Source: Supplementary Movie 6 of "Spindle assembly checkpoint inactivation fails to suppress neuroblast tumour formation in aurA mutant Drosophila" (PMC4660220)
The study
The authors study how the kinase Aurora A and the spindle assembly checkpoint act in dividing neural stem cells (neuroblasts) of third-instar Drosophila larval brains, using single and combined mutants. Brains are dissected and neuroblasts are filmed live.

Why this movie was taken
It is one of a set that follows cyclin B in single neuroblasts of different genotypes, including wild type. This one is the aurA mutant (in the paper, aurA 8839, a null allele with a premature stop codon), with the checkpoint gene mad2 not mutated. Cyclin B-GFP reports the amount of cyclin B; RFP-histone H2A marks chromosomes. Three panels show the same field: left, cyclin B-GFP in grey; middle, RFP-histone H2A in grey; right, merge with cyclin B green and histone red. Spinning-disk maximum-intensity projections at 25 °C, one every 30 s. The clock is h:min:s and runs from -00:10:00 to 01:30:00; in the matching figure, zero is nuclear envelope breakdown. The scale bar is 5 µm in that figure; its length is not stated for the movie.

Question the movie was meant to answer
How do cyclin B level and location change over time in an aurA mutant neuroblast, relative to what its chromosomes do?

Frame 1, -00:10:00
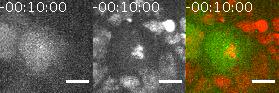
The large cell in the middle is a neuroblast, a larval brain stem cell that divides asymmetrically to renew itself and bud off a small daughter. Cyclin B activates Cdk1, which drives chromosome condensation, nuclear envelope breakdown and spindle assembly. Normally, unattached kinetochores keep the Mad2-dependent checkpoint on. Once all are attached, APC/C-Cdc20 is released to destroy cyclin B, allowing anaphase and exit. Aurora A promotes centrosome maturation and spindle assembly, so its loss should slow attachment and prolong this wait; Aurora A also speeds cyclin B destruction through Polo, independently of the checkpoint (PMC9009772). With Mad2 intact, the movie asks whether cyclin B persists, where it sits, and whether its fall matches chromosome separation.

The neuroblast has already stocked cyclin B and is probably in prophase. Cyclin B-GFP is strongest in a rounded central body about 8 µm across, probably the nucleus, and much weaker toward the edge of the wider cell. H2A marks a small, lumpy chromatin cluster lying toward one side of that body, consistent with condensing chromosomes. The clock places envelope breakdown ten minutes ahead, so cyclin B appears to have entered the nucleus well before it. A neighbouring cell also contains cyclin B, whereas most surrounding small nuclei, probably progeny, show little. One very bright, compact nucleus nearby may be dying or mitotic; this frame cannot distinguish them.

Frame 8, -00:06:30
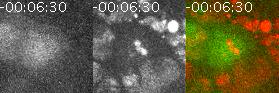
The neuroblast's condensed chromosomes are rearranging while its cyclin B stock holds. H2A shows the compact three-lobed cluster opening within the first minute, with one mass separating slightly from the rest. By the end of the interval the masses lie in a short oblique row. They shift by only a micron or so and stay together, so this is not anaphase. Cyclin B-GFP stays concentrated in the central body, roughly four times stronger there than near the cell edge, with no clear loss, arguing against APC/C-driven destruction so far.

The force behind the rearrangement is not visible. The chromosomes stay within the cyclin B-rich body, which also holds a faint diffuse H2A haze, as expected of an intact nucleus. They are therefore probably shifting inside a closed envelope, and prophase remains the best reading, in line with the clock's reference point.

The very bright neighbouring nucleus stays a smooth, compact sphere, which favours a dying, pyknotic cell over a mitotic one.

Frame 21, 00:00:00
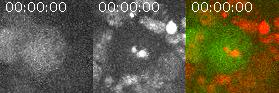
The neuroblast reaches the clock's nuclear envelope breakdown mark with its cyclin B still present and its chromosomes more tightly gathered. The H2A row swings and lengthens over the first two minutes, then draws in to one compact mass with a small satellite beside it. Chromosome compaction and clustering probably both contribute, though a turn toward the viewer could also shorten the row. The satellite could be a chromosome not yet gathered with the rest; the two unequal, nearly stationary masses are not separating anaphase sets.

The probable nuclear pool of cyclin B begins to disperse in the last minute or two. Cyclin B-GFP loses some of its central concentration, the centre falling from about 3.5 to under three times the level near the edge, while the rim brightens slightly and becomes rounder. The faint H2A haze around the chromosomes fades over the same period. Leakage of nuclear contents through an opening envelope would explain both, with mitotic rounding adding the clearer edge, so the change supports the clock's placing of envelope breakdown. The lower central brightness is redistribution rather than destruction, because the signal summed over the cell hardly changes.

The bright neighbour gains a point as a nearby chromatin fragment reaches it, further favouring death over mitosis.

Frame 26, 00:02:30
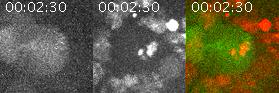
The neuroblast opens its nucleus to the cytoplasm and now behaves like a prometaphase cell whose chromosomes are being pulled on by microtubules. Cyclin B-GFP spreads out of the central body: the centre dims as the rim brightens, so a contrast of more than twofold between them falls to about 1.5-fold by the end. This is the steepest change in its distribution so far, and it fits envelope breakdown at about the zero mark.

H2A shows the compact mass splitting into lobes within the first minute or so, then spreading into a ragged oblique bar by two minutes. The whole group moves toward one side of the cell by roughly a tenth to a fifth of its diameter. The satellite travels along but stays apart, so the chromosomes have not all joined one plate, and nothing resembles anaphase. This larger displacement fits loss of nuclear confinement.

Cyclin B persists in bulk. A faint band lies across the side the chromosomes are leaving, and by two minutes a few bright specks appear beside the displaced chromosomes. Cyclin B binds the spindle, centrosomes and kinetochores in other Drosophila cells (PMC6706241), so these are probably a forming spindle and kinetochores or a pole; without markers I cannot assign them. The sustained level suits a checkpoint still holding APC/C-Cdc20 back.

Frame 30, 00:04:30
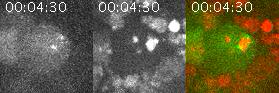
The neuroblast's chromosomes are failing to congress together. H2A shows the ragged bar drawing into one dense wedge near the cell edge. The satellite no longer travels with it, as it did earlier, but drifts steadily away across two minutes until the gap is about half as wide again. A fainter fragment also trails apart from the main mass. Unequal pulling on individual chromosomes would explain this better than anaphase, because no matching sets form.

Cyclin B meanwhile concentrates out of the diffuse pool. Scattered specks become two small foci flanking the main mass, the inner one appearing as a short streak at four minutes and then a bright spot. These could be the poles of a short spindle or clustered kinetochores; the satellite has no obvious focus. The cytoplasmic signal dims, but the neighbouring cell's does not and the total over the neuroblast holds, so this is neither bleaching nor APC/C-driven destruction. Cyclin B is being shared out from the former nuclear region and gathered onto the chromosomes and spindle. Stray chromosomes probably still keep the checkpoint on.

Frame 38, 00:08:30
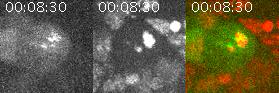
The neuroblast is gathering its stray chromosomes, but alignment is still incomplete. The satellite reverses its earlier drift, closing part of the gap by seven minutes as the faint fragment meets it. The two then appear as one small body that stays outside the main mass. The main mass changes from a three-lobed clump to a compact oblique ellipse, perhaps a crude plate seen nearly edge-on, with the stray chromatin off one face, where a chromosome held near a pole would sit.

Cyclin B-GFP relocates again. The outer focus stretches into a streak at the cell edge, then is lost by seven minutes, when a cluster of specks appears over the main chromosomes and brightens. That weakens the fixed-poles reading and favours kinetochores, with some spindle signal. A separate streak now lies beside the stray chromatin, which earlier had no obvious focus. The diffuse cytoplasmic signal thins by about a quarter as this bound pool builds, but the whole-cell total does not fall, so cyclin B is being recruited rather than destroyed, consistent with the checkpoint still restraining APC/C-Cdc20.

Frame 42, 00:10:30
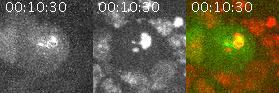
The neuroblast is still held in prometaphase, with a few chromosomes left outside the main group. H2A shows the main mass staying put and turning slightly from oblique to upright. The stray chromatin comes apart again: the faint fragment beside the satellite becomes distinct by ten minutes and sharper thirty seconds later. The merger I described was therefore only transient contact or overlap in projection, and at least two bodies remain uncongressed.

Cyclin B-GFP stays concentrated here. Its specks over the main mass shift from frame to frame and end as a broken ring around it, joined to a streak running between the two strays. Kinetochores at the rim of the mass could explain the ring. The streak may be spindle fibres or a pole with the strays held close by, as expected if spindle assembly is weak.

Wild-type neuroblasts usually enter anaphase around this time. Here cytoplasmic cyclin B shows no clear loss, consistent with an active checkpoint.

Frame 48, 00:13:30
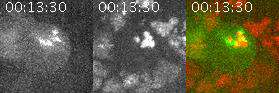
The neuroblast is still in prometaphase, and its main chromosome group is losing order. H2A shows a lobe pushing out of the compact mass at 11:30. The mass then becomes forked and, by 13:00, three-lobed, which weakens my earlier crude-plate reading. Uneven pulling on chromosomes by a poorly organised spindle would explain this, although rotation of the mass could contribute. The lobes stay joined, so this is not anaphase. The two strays come together by 11:30 and travel as one small, uneven body. They end closer to the main mass but still outside it, and their earlier transient contact makes a lasting union uncertain.

Cyclin B-GFP follows this rearrangement. Its ring breaks up within a minute, leaving a streak between the stray and main chromatin and a separate group of specks along the upper lobe. Kinetochores and short spindle fibres both remain possible. Cytoplasmic cyclin B shows no clear fall, as expected if incomplete attachment keeps the checkpoint restraining APC/C-Cdc20.

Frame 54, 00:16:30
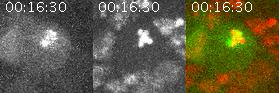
The neuroblast is drawing its stray chromatin back to the main group, sixteen minutes into mitosis, but without forming a plate. H2A shows the stray body swinging around the main mass rather than heading straight in. It touches the upper lobe at 14:30, separates again at 15:00, then rejoins by 16:00 and is still touching at the end. Capture by new microtubules could explain this, but earlier contacts did not last and projection can mimic joining. The main mass stays three-lobed, so gathering is outpacing alignment.

Cyclin B-GFP merges from a streak and separate specks into an oblique band by 15:30, then a broader speckled patch over the chromosomes. The streak did not follow the stray, which carries little cyclin B at 15:00. This weakens its link to the stray's kinetochores and favours spindle structure or kinetochores of the main group. Cytoplasmic cyclin B shows no abrupt loss, and no sister sets separate, consistent with continued checkpoint restraint.

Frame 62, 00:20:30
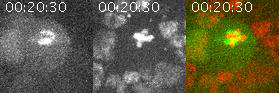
The neuroblast has kept its stray chromatin with the main group while continuing to rearrange the chromosomes, now more than twenty minutes past the zero mark. No separate body reappears outside the mass, so the earlier rejoining looks more like lasting capture than another brief contact. H2A shows the three lobes packing into an upright block by 18:00. From 19:00 the block opens and spreads into a bar lying crosswise to its earlier axis, with one lobe projecting from each side.

Cyclin B-GFP divides from its broad patch into two short streaks, then ends as a broken ring with a bright arc along each side of the bar. By the end a faint haze also tapers away from both ends of the bar toward opposite sides of the cell, the first sign of a bipolar spindle. The bar therefore lies along the likely spindle axis, so it is probably chromosomes strung out toward the poles rather than a plate; without separating sets, it is not anaphase. The arcs would then be kinetochores or fibre bundles running alongside them, though no pole is marked. Cytoplasmic cyclin B persists without clear loss, consistent with a checkpoint still unsatisfied.

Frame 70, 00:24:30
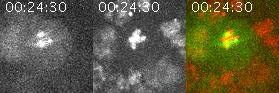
The neuroblast is pulling an outlying group of chromosomes back into the main mass, still without a stable plate, more than twenty-four minutes after the zero mark. H2A shows the crosswise bar reorganising by 22:00 into an upright block with a long arm off one side. The arm stays extended through 23:30, keeping the group about 5 µm wide, then shortens over the last minute, leaving a compact cross. Chromosomes lying out along the spindle are probably being drawn inward, although tilting in projection could also shorten the arm.

Cyclin B-GFP keeps its two bands, one on each side of the arm's axis, until about 24:00, while haze tapers to either side of the chromosomes in line with the arm, supporting a weak bipolar spindle along that axis. The bands then gather into an upper spot and a lower speckled patch over the chromatin, probably kinetochores plus spindle fibres. Cytoplasmic cyclin B persists and no sister sets separate, consistent with continued checkpoint restraint.

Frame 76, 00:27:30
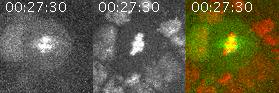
The neuroblast is at last organising its chromosomes into something like a metaphase plate, about twenty-seven minutes into mitosis. H2A shows the cross losing its longer side arm by 25:30. A faint point on the opposite side persists until about 26:00, then is drawn in, leaving a compact, slightly oblique bar by 27:30. Chromosomes lying along the spindle are probably being brought to its equator, although rotation in projection could exaggerate the order.

Cyclin B-GFP supports this: its separate spots and streaks gather into a central patch, with haze tapering to both sides across the bar, clearest at 26:30. This matches the axis suspected earlier and strengthens the case for a bipolar spindle. The bar's ends carry little cyclin B, so they may be chromosome arms extending beyond kinetochores clustered in the centre.

Cytoplasmic cyclin B persists and no sister sets separate. Better alignment has therefore not yet visibly released APC/C-Cdc20; some attachments may remain incomplete.

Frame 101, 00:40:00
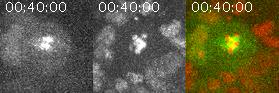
The neuroblast cannot hold the plate-like arrangement it had reached and remains in a prometaphase-like state forty minutes into mitosis. H2A shows the bar shortening by 29:30, then forking by 31:30 as a rounded chromatin body stands off its upper end. The bar partly re-forms, curved at 34:00 and oblique at 36:00, before breaking into a lobed cluster; the body draws closer by 40:00. The earlier metaphase-like order was therefore transient, probably because spindle forces or attachments are unstable, though tilting may contribute.

Cyclin B-GFP stays concentrated over the chromosomes, shifting from a tapered patch to an oblique band and then a few bright clumps, probably kinetochores plus spindle fibres. The rounded body carries little, so it may be mostly chromosome arm. Cytoplasmic cyclin B persists without an abrupt fall and no sister sets separate, consistent with the checkpoint still restraining APC/C-Cdc20.

A tiny H2A dot persists at the cell's margin, and from about 34:00 another moves beside a neighbouring nucleus, both without cyclin B; they may be debris from the dying neighbour rather than lost chromosomes.

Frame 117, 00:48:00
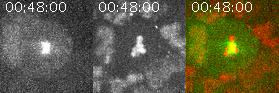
The neuroblast has regained a plate-like arrangement and is holding it better than before, yet it remains in mitosis at forty-eight minutes. H2A shows the loose cluster packing into an oblique bar by 41:30. A rounded body stands just off its upper end at 42:30 and rejoins by 44:00. From 45:30 the mass keeps a three-armed form, one arm up and two splayed below, which suggests more balanced spindle forces than in the earlier reshuffling.

Cyclin B-GFP condenses from several clumps into one compact patch where the arms meet, with faint haze tapering to both sides, across the long axis of the chromosomes. This fits kinetochores clustering at the equator of a bipolar spindle; the arms carry little cyclin B, so they are probably chromosome arms projecting outward.

Cytoplasmic cyclin B persists and no sister sets separate, so better order has still not visibly released APC/C-Cdc20. The H2A dots keep shifting outside the chromosome mass without cyclin B, which favours debris over lost chromosomes.

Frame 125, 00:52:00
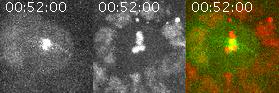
The neuroblast still has a roughly bipolar spindle at fifty-two minutes, but part of its chromosome set is again pulling out of line. H2A keeps the three-armed form until about 50:30. The upper arm and core then draw into a straight column, and the two lower arms flatten into a crosspiece joined to it by a narrow neck by 51:30. The column may be chromosomes at the equator seen edge-on, with the crosspiece being chromosomes stretched along the spindle axis. The unequal pieces lie at right angles and stay joined, so this is not anaphase.

Cyclin B-GFP supports that axis: haze tapers to both sides of the column around 50:00, and at the end a thin line runs from the central patch toward the cell edge, probably a spindle fibre bundle. The patch becomes rounder and perhaps slightly weaker, but the cytoplasmic pool persists, consistent with continued checkpoint restraint.

The H2A dots drift and multiply outside the chromosome mass, further favouring debris.

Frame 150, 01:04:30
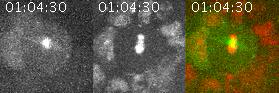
The neuroblast is now settling its chromosomes into their most orderly plate so far, yet it stays in mitosis more than an hour after the zero mark. H2A shows the lower crosspiece drawing in by 56:00, while an arm swings out sideways from the top. The column nearly parts at its neck around 58:00, then the arm retracts from 01:00:30, leaving a narrow, straight column by 01:04:30. The near-gap lies across the spindle axis and closes again, so it is not anaphase.

Cyclin B-GFP stays centred on that neck throughout, with faint fibres tapering to both sides, consistent with kinetochores held at the equator of a bipolar spindle. The mobile, cyclin B-poor ends are therefore probably chromosome arms, which weakens my reading of the crosspiece as chromosomes stretched along the spindle.

The neuroblast's cyclin B also begins a slow decline. From about 58:00 its cytoplasmic signal slips to roughly an eighth below the long plateau, and the central patch shrinks, while the neighbour's signal holds, so bleaching is a poor explanation. As order improves, APC/C-Cdc20 may be starting to work at a low rate, either because fewer kinetochores still signal or because restraint is leaky. Most of the pool persists, so mitosis continues.

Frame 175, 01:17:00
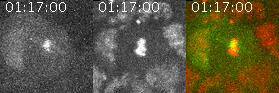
The neuroblast remains in mitosis seventy-seven minutes after the zero mark, while its cyclin B stock continues to drain slowly. H2A shows the straight column narrowing again to a thin neck at 01:06:30, then closing by 01:08:30 as a lobe bulges from one side. From 01:11:00 the chromosomes hold an oblique column, which shortens and broadens at its lower end by 01:17:00. The order reached earlier was therefore only partly stable, but no sister sets separate.

Cyclin B-GFP stays centred on the chromosomes, then shrinks by 01:15:00 and ends as an uneven group of specks, with a faint spindle line still crossing the cell. The cytoplasmic disc fades steadily, to about two thirds of its plateau signal, while the neighbour loses almost none. Bleaching alone would explain that difference poorly. APC/C-Cdc20 is probably active at a low rate, through partial checkpoint release or slow leakage of cyclin B destruction under an active checkpoint. Loss of Aurora A may itself slow this step, because in these neuroblasts it delays cyclin B destruction even without the checkpoint (PMC9009772).

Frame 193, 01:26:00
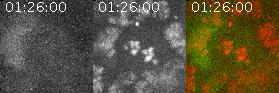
The neuroblast finally enters anaphase, roughly 85 minutes after envelope breakdown, as its last visible cyclin B disappears. Through 01:23:00 its chromosomes stay a joined, oblique column, and by 01:24:30 they draw into a broader block. By 01:25:30, H2A shows two similarly sized sets parting across the former column, along the spindle axis inferred earlier, and by 01:26:00 they are about 3.5 µm apart. A small body lies on the outer side of each set, perhaps the tiny fourth chromosomes leading poleward.

Cytoplasmic cyclin B goes first, falling about three times faster than before and losing nearly half its remaining signal by 01:23:00, while the chromosome-associated patch barely changes. The patch then collapses within about two minutes: a small spot at 01:24:30, faint at 01:25:00 and nearly gone at 01:25:30, just as the sets part. The neighbour keeps its signal, so bleaching alone is unlikely. This supports fuller APC/C-Cdc20 release, which probably also destroyed securin and freed separase to cut cohesin. Paired separation suggests the checkpoint was eventually satisfied rather than simply bypassed, though attachment is not measured here. Losing Aurora A thus delays, but does not block, cyclin B destruction and anaphase in this cell.

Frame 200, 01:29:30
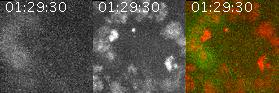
The neuroblast carries anaphase through cleanly, moving its two chromosome sets toward opposite sides of the cell. H2A shows their separation growing about fourfold, from 3.5 to 14 µm, in three and a half minutes, at a steady 3.4 µm per minute until about 01:28:30 and then roughly half as fast. Shortening kinetochore fibres probably start this movement, and spindle elongation likely adds to a separation this wide. The small bodies still lead each set at 01:27:00. The sets then curl into a ring on one side and a poleward-open crescent on the other, consistent with chromosomes gathering around each pole. One small body merges with the ring by about 01:28:00; the other is still distinct, poleward of the crescent, at 01:29:30. No chromatin bridge or laggard is visible between the sets, strengthening the case that attachments were largely corrected before anaphase.

Cyclin B-GFP fades from a last cytoplasmic trace to background by about 01:27:00 while the neighbour keeps its signal, so low Cdk1 activity probably now permits mitotic exit. The sets have not visibly decondensed, and without a membrane marker neither cytokinesis nor unequal daughter size can be judged. Without Aurora A, this cell spent most of its mitosis with high cyclin B and unsettled chromosomes, then lost cyclin B and separated them.

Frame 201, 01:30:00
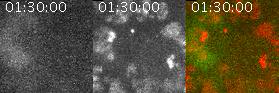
The neuroblast ends the movie in late anaphase, with its two chromosome sets still moving slightly apart. H2A shows their separation growing by only about 0.4 µm, or 3%, in thirty seconds, continuing the slowing already under way. Both sets stay bright and compact, so chromatin has not visibly decondensed and nuclei have not yet re-formed. Spindle elongation probably drives these last movements, although sliding or rotation of the sets could contribute. The small body poleward of one set is now barely visible, so it has either been gathered in or moved out of focus.

Cyclin B-GFP remains at background in the neuroblast while the neighbour keeps its signal, which is consistent with continuing mitotic exit. In this aurA cell, cyclin B loss was therefore long delayed but effectively complete, and coincided with paired chromosome separation. Cytokinesis and daughter fate lie beyond what the movie shows.

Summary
Cyclin B keeps Cdk1 active, and so keeps the cell in mitosis, until APC/C-Cdc20 destroys it. Unattached kinetochores normally delay this through Mad2. Without Aurora A, this neuroblast was slow to order its chromosomes. Its cyclin B was concentrated in the probable nucleus from -10:00, spread through the cell around zero, and gathered at the chromosomes and probable spindle fibres from about 2:00. Stray chromatin stayed outside the main mass until about 16:00. Plate-like order appeared at 27:30, broke up by 40:00, partly returned by 48:00 and was best at 1:04:30. Faint cyclin B haze tapering to both sides suggested a bipolar spindle from about 20:00.

Cytoplasmic cyclin B held a plateau from about 9:00, slipped slowly from about 58:00 and fell faster after 1:17:00. The chromosome-associated patch collapsed between 1:23:30 and 1:25:30, when two similar chromosome sets first parted. They were about 14 µm apart by 1:30:00 without a visible bridge or laggard. Prolonged checkpoint signalling may explain part of the delay, but neither attachment nor checkpoint activity was measured. Published work finds that removing the checkpoint does not restore normal timing in aurA neuroblasts (PMC9009772), and the study's aurA mad2 cell still took about 33 minutes to anaphase.

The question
In this aurA neuroblast, cyclin B stays high for about an hour while chromosomes remain unsettled, drains slowly, then disappears as anaphase begins at about 1:25:30; the study's wild-type cell does so at about 10:30. Its location changes from nuclear (-10:00) to cell-wide (2:30), specks around the main mass and stray chromatin (8:30), clumps over the chromosomes (24:30) and one compact central patch (52:00). The cytoplasm reaches background by about 1:27:00. The neighbour keeps its signal, which confirms loss.

The movie answers clearly for timing and broad location in this cell. It answers only partly for amount, since the central patch saturates the display and focus is uncorrected, and for kinetochores versus spindle, which are unmarked. One cell cannot show typical duration or prove that the checkpoint causes it.

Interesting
1. Cytoplasmic cyclin B fell by nearly half from 1:17:00 to 1:23:00 while the chromosome-associated patch barely changed, then the patch vanished within about two minutes. Bound cyclin B might be protected from, or reached later by, APC/C-Cdc20. The wild-type cell also loses its patch last, so the order does not need Aurora A loss. Confidence is moderate, because a saturated patch hides early loss. Unsaturated, bleach-corrected decay rates of both pools, with kinetochore and microtubule markers, would test this.

2. Plate-like order formed and collapsed repeatedly, and about twenty minutes passed between the best column and anaphase, while cyclin B was already draining. Repeatedly lost attachments could keep renewing the checkpoint signal, or Aurora A loss could itself slow cyclin B destruction. I am confident of the rearrangement, less so of its cause, since rotation contributes. Imaging tubulin and Mad2 with cyclin B in the same cell, with and without Mad2, would distinguish these.

3. The wild-type cell keeps a bright cyclin B focus at a spindle pole, but no steady pole focus appeared here, which fits poor centrosome maturation. Even so, the anaphase sets ended about 14 µm apart, farther than the rounded cell's roughly 12 µm width. Cell and spindle elongation may therefore work well without Aurora A. Confidence is moderate, because cell edges are faint and these are single cells. Membrane, centrosome and tubulin markers, compared with wild type, would test this and reveal daughter-size asymmetry.

